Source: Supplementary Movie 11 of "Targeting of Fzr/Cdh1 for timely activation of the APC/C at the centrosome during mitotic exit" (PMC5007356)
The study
The authors ask how the ubiquitin ligase APC/C and its activator Fzr (Cdh1) are controlled in space during the cell cycle, and what the centrosome protein Spd2 has to do with it, using fly tissues and cultured cells.

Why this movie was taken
It shows live neuroblasts (neural stem cells) from third-instar larval brains, slightly squashed. The flies lack their own Spd2 and carry RFP-Spd2-DK, a Spd2 with its KEN-box and D-box motifs mutated; a companion movie shows RFP-Spd2-WT. Green: AurA-GFP, the mitotic kinase Aurora A, followed at centrosomes. Red: mCherry-Tubulin (microtubules), used to follow mitosis; RFP-Spd2 might also add red signal, which the paper does not state. Both are driven by wor-Gal4. One panel, spinning-disk confocal, single optical sections 30 s apart, 51 frames; printed clock 00:00 to 25:00 (min:s). What time zero marks is not stated for the movie. Scale bar 5 µm.

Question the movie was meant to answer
How does the AurA-GFP signal at the centrosomes behave over time as these neuroblasts go through mitotic exit?

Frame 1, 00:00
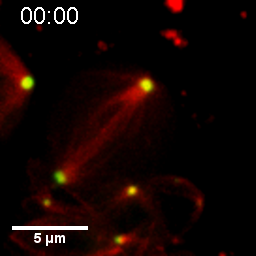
The central cell is a neuroblast in mitosis, with its spindle strung between two centrosomes about 8 µm apart. Tubulin fibres converge on both poles, and AurA-GFP is packed into a compact body at each. Aurora A there normally promotes pericentriolar material recruitment and microtubule nucleation, so a bright AurA signal marks a mature mitotic centrosome. A neighbouring neuroblast, cut off at the edge of the field, also has a focused microtubule pole loaded with AurA; whether it is a spindle pole cannot be told from one end. The smaller cells below carry weaker AurA spots, some with microtubules around them; they are probably progeny or cells at other cycle stages.

From other work, APC/C first acts with Fzy/Cdc20 to trigger anaphase, then with Fzr/Cdh1, which targets Aurora A for destruction as cells exit mitosis. Spd2 is a scaffold of the pericentriolar material, and in fly embryos it also recruits Aurora A [PMC11804907]. Here the only Spd2 expected is the version lacking its KEN and D-box motifs, which APC/C activators commonly recognise. The test is whether centrosomal AurA still falls on schedule when those motifs are missing.

The AurA-loaded, focused poles suggest that this Spd2 still builds working centrosomes; bipolarity alone would not show it, because animal cells can build bipolar spindles without centrosomes [PMC4447278]. I would guess metaphase or early anaphase, since chromosomes are unlabelled and no furrow is visible. Some pole signal overlapping AurA may be RFP-Spd2 rather than tubulin.

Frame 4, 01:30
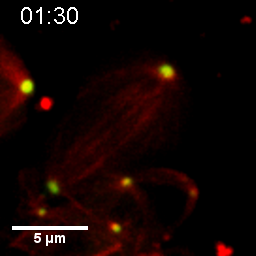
The neuroblast is in anaphase B, driving its spindle poles apart: the centrosomes separate steadily from about 8 to between 10 and 11 µm in 90 seconds, roughly 1.5 µm/min. This settles the earlier metaphase-or-anaphase question, although chromosomes remain unseen. The dense tubulin cone at each pole thins as the bundles splay apart, while fibres persist across the middle. Probably kinetochore fibres are depolymerising as antiparallel microtubules slide apart in the midzone. No furrow is visible yet.

Anaphase implies that APC/C-Fzy has been activated, and AurA stays concentrated at both centrosomes. It dips modestly, by about a tenth at the pole away from the small cells and about a quarter at the pole facing them. Some AurA may leave as the mitotic centrosome relaxes, or the moving poles may shift in focus. Fzr-dependent destruction normally comes later, so neither the dip nor the persistence reveals an effect of the Spd2 mutations. The fainter pole faces the small cells and may be the one destined for the ganglion mother cell.

The neighbouring neuroblast keeps a dense, focused pole, so it is probably still before anaphase.

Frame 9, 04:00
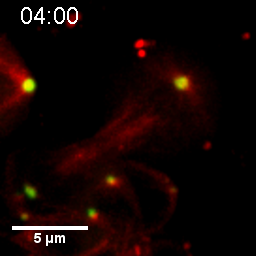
The neuroblast is moving from anaphase B into telophase, building a central spindle and probably starting cytokinesis. Its poles are still separating, but pole separation slows to roughly 0.5 µm/min by the end of the interval, reaching about 12 µm. Tubulin thins beside both centrosomes, while the fibres between them condense into a denser bundle that no longer visibly reaches either pole. Antiparallel microtubules are probably being cross-linked in the midzone as their polar ends disassemble. From about 03:00 the bundle narrows at a waist, most likely squeezed by a furrow, although membrane and myosin are unlabelled. The waist lies nearer the pole facing the small cells, supporting its assignment to the ganglion mother cell. The opposite centrosome now carries a faint aster.

AurA stays concentrated at both centrosomes, so separation and midzone assembly have advanced without clear AurA loss. Without the Spd2-WT timing, this cannot yet be called abnormal. The neighbour's pole remains dense and focused.

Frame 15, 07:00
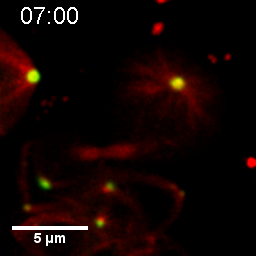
The neuroblast has finished driving its poles apart and is now in late telophase, pinching its central spindle toward a midbody. Pole separation peaks near 12.5 µm around 04:30 to 05:00, then falls to about 11 µm as the presumptive ganglion mother cell's centrosome drifts inward. The midzone bundle shortens from over 7 to about 4.5 µm, narrows, and keeps a thin waist. It also pivots off the pole axis, probably as the daughters resettle around a closing furrow.

The neuroblast centrosome meanwhile turns its faint aster into long radiating microtubules. Spindle disassembly may free tubulin for this growth, while retained pericentriolar material nucleates it. In wild-type neuroblasts one centrosome also stays active after mitosis, so the aster alone is not a defect.

AurA remains strong there. The smaller daughter's centrosome still holds AurA too, in an elongated body with little overlapping tubulin or RFP signal, suggesting less nucleating capacity. AurA is thus outlasting the spindle, but this is not yet a sign of impaired removal: the Spd2-WT companion neuroblast also keeps essentially all its centrosomal AurA about 4 minutes after its waist forms.

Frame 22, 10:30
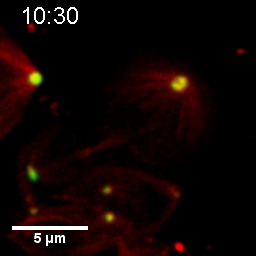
The neuroblast is completing mitotic exit: its central spindle is being compacted and dismantled into a thin intercellular bridge. The midzone bundle loses much of its tubulin and thickness, with the fastest fading before 09:00, and tilts toward the line between the two daughters. Contraction of the furrow probably squeezes it while its outer microtubules depolymerise. Abscission is not visible.

The neuroblast's aster shifts from radiating all around to sweeping into the cell body on two sides of a tubulin-poor region, possibly a re-forming nucleus. Its centrosome looks slightly larger and by 10:00 uneven inside, perhaps centrioles disengaging, although a single optical section cannot settle this. The presumptive ganglion mother cell's centrosome moves outward toward the cell edge and gains only faint microtubules.

AurA does not fall at either centrosome about 7 minutes after the waist appeared. The neuroblast's signal even climbs by about 15%, back to its level at 00:00, though better focus could contribute. This is where the two genotypes part: in the Spd2-WT companion neuroblast, at a similar time after its waist, AurA is already down to roughly two thirds and falling fast. Removal is therefore delayed here, at least in these single cells. The neighbour's focused pole, still loaded with AurA, suggests it remains before anaphase.

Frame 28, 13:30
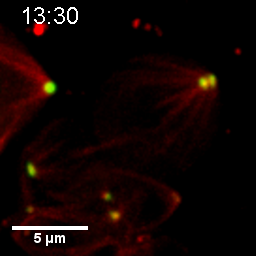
The neuroblast is leaving mitosis with its centrosome dividing in two, and both halves still hold AurA. The uneven body seen at 10:30 resolves by 12:00 into two touching bodies about 0.6 µm apart, supporting centriole disengagement. In wild-type neuroblasts the daughter centriole then keeps its microtubule-organising activity while the mother sheds it [PMC7433902]. Here the bodies carry equal AurA at 12:00, and by 13:30 the outer one is about a fifth weaker, a possible first hint of that asymmetry.

The pair moves nearly 2 µm outward to the cell edge, perhaps drawn by cortical motors, as its microtubules lengthen across the cell around a rounder tubulin-poor region, probably the nucleus. The intercellular bridge keeps fading, without visible abscission. From about 12:30 the presumptive ganglion mother cell's centrosome clearly sends out a modest aster, so it nucleates better than I suggested at 07:00. AurA thus persists about 10 minutes after the waist appeared, near its starting level in the neuroblast and on centrosomes that are still nucleating. The Spd2-WT companion neuroblast has lost about four fifths of its centrosomal AurA by this stage.

The neighbour's pole advances about 1 µm and its cone hollows between two bundles. Early anaphase, spindle rotation or a nucleus between the bundles could explain this; its other pole is out of view.

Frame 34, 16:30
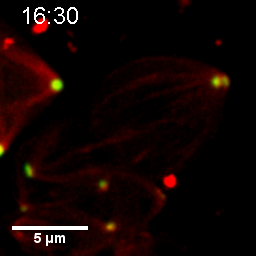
The neuroblast is now losing centrosomal AurA: the signal on its centrosome pair falls by more than a quarter as the cell spreads its microtubules through an interphase-like array. Both bodies dim, the outer one by about 40% and the inner by about 15%, so the difference between them is growing and may reflect one centriole shedding pericentriolar material. The pair moves another 0.8 µm or so outward but stays together, and long fibres now arc along the cortex and around the probable nucleus, while the array close to the centrosomes thins.

The ganglion mother cell's centrosome dips slightly in this frame but has otherwise held its AurA level since 01:30, while extending a long bundle along the boundary with the small cells. That steadiness argues against bleaching as the cause of the neuroblast's loss, though focus could contribute. The decline comes some 5 minutes later than in the Spd2-WT companion neuroblast, so removal looks late rather than absent. A thin fibre still runs between the daughters; abscission remains unseen.

Two AurA spots among the small cells, which had drifted together since the start, part again from about 1.4 to 2.8 µm, so they may be wandering rather than separating.

A second AurA-rich pole enters view at least 5.5 µm from the neighbour's, joined by one bundle. This weakens my anaphase reading; these may be centrosomes flanking a nucleus before spindle assembly, or two poles of a multipolar spindle.

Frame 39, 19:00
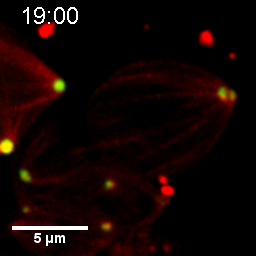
The neuroblast's AurA loss runs on until about 18:00 and then halts, leaving its centrosome pair with about 60% of its starting AurA in a cell that otherwise looks interphase-like. The outer body is down to roughly a third of what it held at 12:00, while the inner one bottoms out at about two thirds and starts to recover slightly. Long fibres still run from the pair around the probable nucleus. The pair slides about 0.8 µm along the cell edge, mostly by 18:00, and stays close. The imbalance between the bodies is consistent with uneven pericentriolar material, though focus could contribute.

AurA also remains steady at the ganglion mother cell's centrosome, so it now outlasts the waist's appearance by 16 minutes. In the Spd2-WT companion, the neuroblast centrosome has essentially cleared by this stage, which makes removal here both late and incomplete.

The fibre between the daughters fades at its ganglion mother cell end from about 17:30. Bridge microtubules may be disassembling, but this does not show abscission.

The neighbour keeps both poles bright and about 5.3 µm apart, with dense bundles running inward around a tubulin-poor interior. The Spd2-WT companion neuroblast shows a similar arrangement before spindle assembly, with two AurA-rich centrosomes about 5 µm apart flanking the nucleus, so a prophase-like state is as plausible as a stalled or multipolar spindle.

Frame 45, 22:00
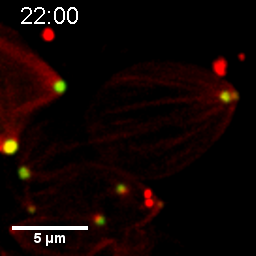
The neuroblast's two centrosomes keep diverging, as the outer body loses another third of its AurA while the inner one regains about a quarter, so their total hardly changes. The outer body had already shed most of its AurA between 13:30 and 18:00; from about 21:00 what remains there is mainly tubulin or RFP-Spd2 signal, which has not fallen in step. AurA loss from the outer body is therefore gradual and selective, though slight defocus may add to it. In wild-type neuroblasts the mother centriole loses activity and moves off, while the daughter stays active [PMC7433902]. The outer body may be that mother, but it remains only about 0.6 µm away. The inner body still anchors long microtubules sweeping around the probable nucleus, and its recovery may mean that AurA is being recruited again faster than it is removed, or that the body has come into better focus.

AurA persists at the ganglion mother cell's centrosome, 19 minutes after the waist appeared, although its long bundle fades. AurA removal is therefore uneven rather than blocked everywhere. A neuroblast in the unperturbed control movie also keeps one AurA spot this long, but at only about a fifth of its starting signal.

The neighbour still holds both bright poles 5.1–5.3 µm apart with dense bundles, so a prophase-like state or a stalled or multipolar spindle all remain plausible.

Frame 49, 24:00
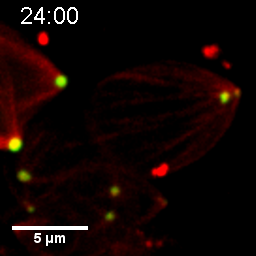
The neuroblast's two centrosomes sit slightly further apart while their difference in AurA widens. The AurA-poor outer body shifts from about 0.6 to 0.9 µm from the AurA-rich inner one, mostly after 23:00, toward the cell edge, while the inner body gains about another tenth in AurA. This fits the 22:00 reading: the outer body may be the mother centriole, which in wild type loses its activity and leaves, though centriole identity is unmarked and a shift of 0.3 µm could be jostling. The inner body still anchors the long interphase-like array, so it probably keeps active scaffold.

The ganglion mother cell's centrosome also keeps its AurA, with no measurable loss since 01:30, 21 minutes after the waist appeared. A control ganglion mother cell has lost about three quarters of its centrosomal AurA by a similar time, so this retention is unlikely to be the normal course.

Two AurA spots among the small cells drift together again, from about 2.6 to 1.7 µm.

The neighbour holds its bright poles about 5.1 µm apart, and the lower one now extends a bundle deep into the cell. It is still not visibly exiting mitosis.

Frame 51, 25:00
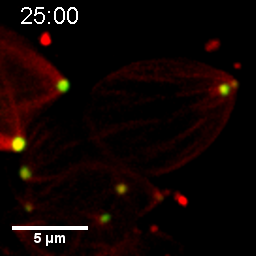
The neuroblast ends the movie in an interphase-like state with AurA still on its centrosomes, about two thirds of its starting amount and most of it on one. The AurA-rich inner body is brighter than at any time since the two bodies split and anchors fibres that sweep around the probable nucleus and along the cortex, while the outer body stays AurA-poor. The pair slides about 0.5 µm along the cell edge, and the gap closes from 0.9 to about 0.75 µm: these centrosomes are unequal but not yet clearly parting.

The ganglion mother cell's centrosome also keeps AurA, about 22 minutes after the waist appeared. Spindle disassembly therefore did not require AurA clearance. The Spd2-WT companion neuroblast clears its centrosomal AurA within about 13 minutes of its waist, so the retention here fits impaired Fzr-dependent destruction. A second cause is possible: Spd2 without these motifs builds up to about twice the normal-motif level in larval brains [PMC10074082], and Spd2 recruits Aurora A in fly embryos [PMC11804907], so a larger scaffold could simply hold more AurA.

The small-cell AurA spots widen again to about 2.2 µm, suggesting wandering. The neighbour's poles draw in to about 4.8 µm, continuing a slow decline that argues against anaphase, though tilting could contribute.

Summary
The neuroblast divides asymmetrically, and its centrosomes, built with Spd2 lacking its KEN-box and D-box, keep Aurora A long after the spindle is gone. At 00:00 its spindle joins two AurA-rich poles about 8 µm apart. Anaphase B drives them to about 12.5 µm by 04:30–05:00. Midzone microtubules condense, and a waist appears from about 03:00, probably squeezed by the furrow. By 07:00 the neuroblast centrosome has grown a large aster while the presumptive ganglion mother cell's has almost no microtubules; the latter clearly nucleates a modest aster from about 12:30. The central spindle thins to a faint bridge, without visible abscission. By 12:00 the neuroblast centrosome resolves into two bodies, probably disengaged centrioles, which move to the cell edge and anchor an interphase-like array around a probable nucleus. The outer body loses most of its AurA between about 13:30 and 18:00 and fades further afterwards; the inner one dips until about 18:00, then recovers to 25:00. The ganglion mother cell's centrosome dips by about a quarter in early anaphase and then holds steady to the end. A neighbouring cell keeps bright, focused poles and never visibly exits mitosis.

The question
During mitotic exit AurA-GFP stays at both centrosomes. In the neuroblast it remains near its starting level through 12:30, falls to a little under 60% by about 18:00, then plateaus and ends near two thirds, almost all on the inner body. The ganglion mother cell's centrosome keeps a steady level from 01:30 to 25:00, about 22 minutes after the waist appeared. The companion movies supply the timing. The Spd2-WT neuroblast also keeps its AurA through 07:00, so persistence in telophase is normal, but it is below half by 11:00 and down to about 5% by 16:00. An unperturbed control neuroblast settles at about a fifth, on one body, and a neuroblast depleted of Fzr by RNAi retains most of its AurA to 20:00, as here. Removal in this cell is therefore late and incomplete, resembling loss of Fzr. It need not be only failed destruction: Spd2-DK accumulates about twofold over Spd2-WT in larval brains [PMC10074082], and Spd2 recruits Aurora A in fly embryos [PMC11804907], so extra scaffold could hold more AurA. One cell per genotype, single sections, separate display scaling and near-saturated early signal limit precision.

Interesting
First, the neuroblast's two centrosomes become unequal in AurA, visibly from 16:30, while staying within about 1 µm. The outer body may be the mother centriole shedding pericentriolar material, so this asymmetry may not need Spd2's KEN and D-boxes. The inner body regains AurA after 18:00 as the outer one loses it, which points to a local balance of recruitment and removal rather than a block. I am fairly confident of the inequality, less of the regain, since focus could mimic it, and not of identity. Labelling the daughter-centriole protein Centrobin, with z-stacks and AurA-GFP photobleaching recovery, would test it.

Second, the presumptive ganglion mother cell's centrosome is AurA-rich but microtubule-poor at 07:00, then forms an aster by 13:30 with no change in AurA. AurA presence may not set nucleating capacity, or much of the AurA may be inactive. I am moderately confident, since asters can leave the focal plane. Imaging γ-tubulin, Cnn, EB1 comets and active AurA would separate these.

Third, the neighbour holds two bright poles whose spacing shrinks from at least 5.5 to 4.8 µm without visible exit, with bundles around a tubulin-poor interior. It could be in prolonged prophase, mitotically delayed or multipolar; confidence is low because most of it is out of view. Histone labelling, full volumes and checkpoint-deficient mad2 flies would distinguish these.

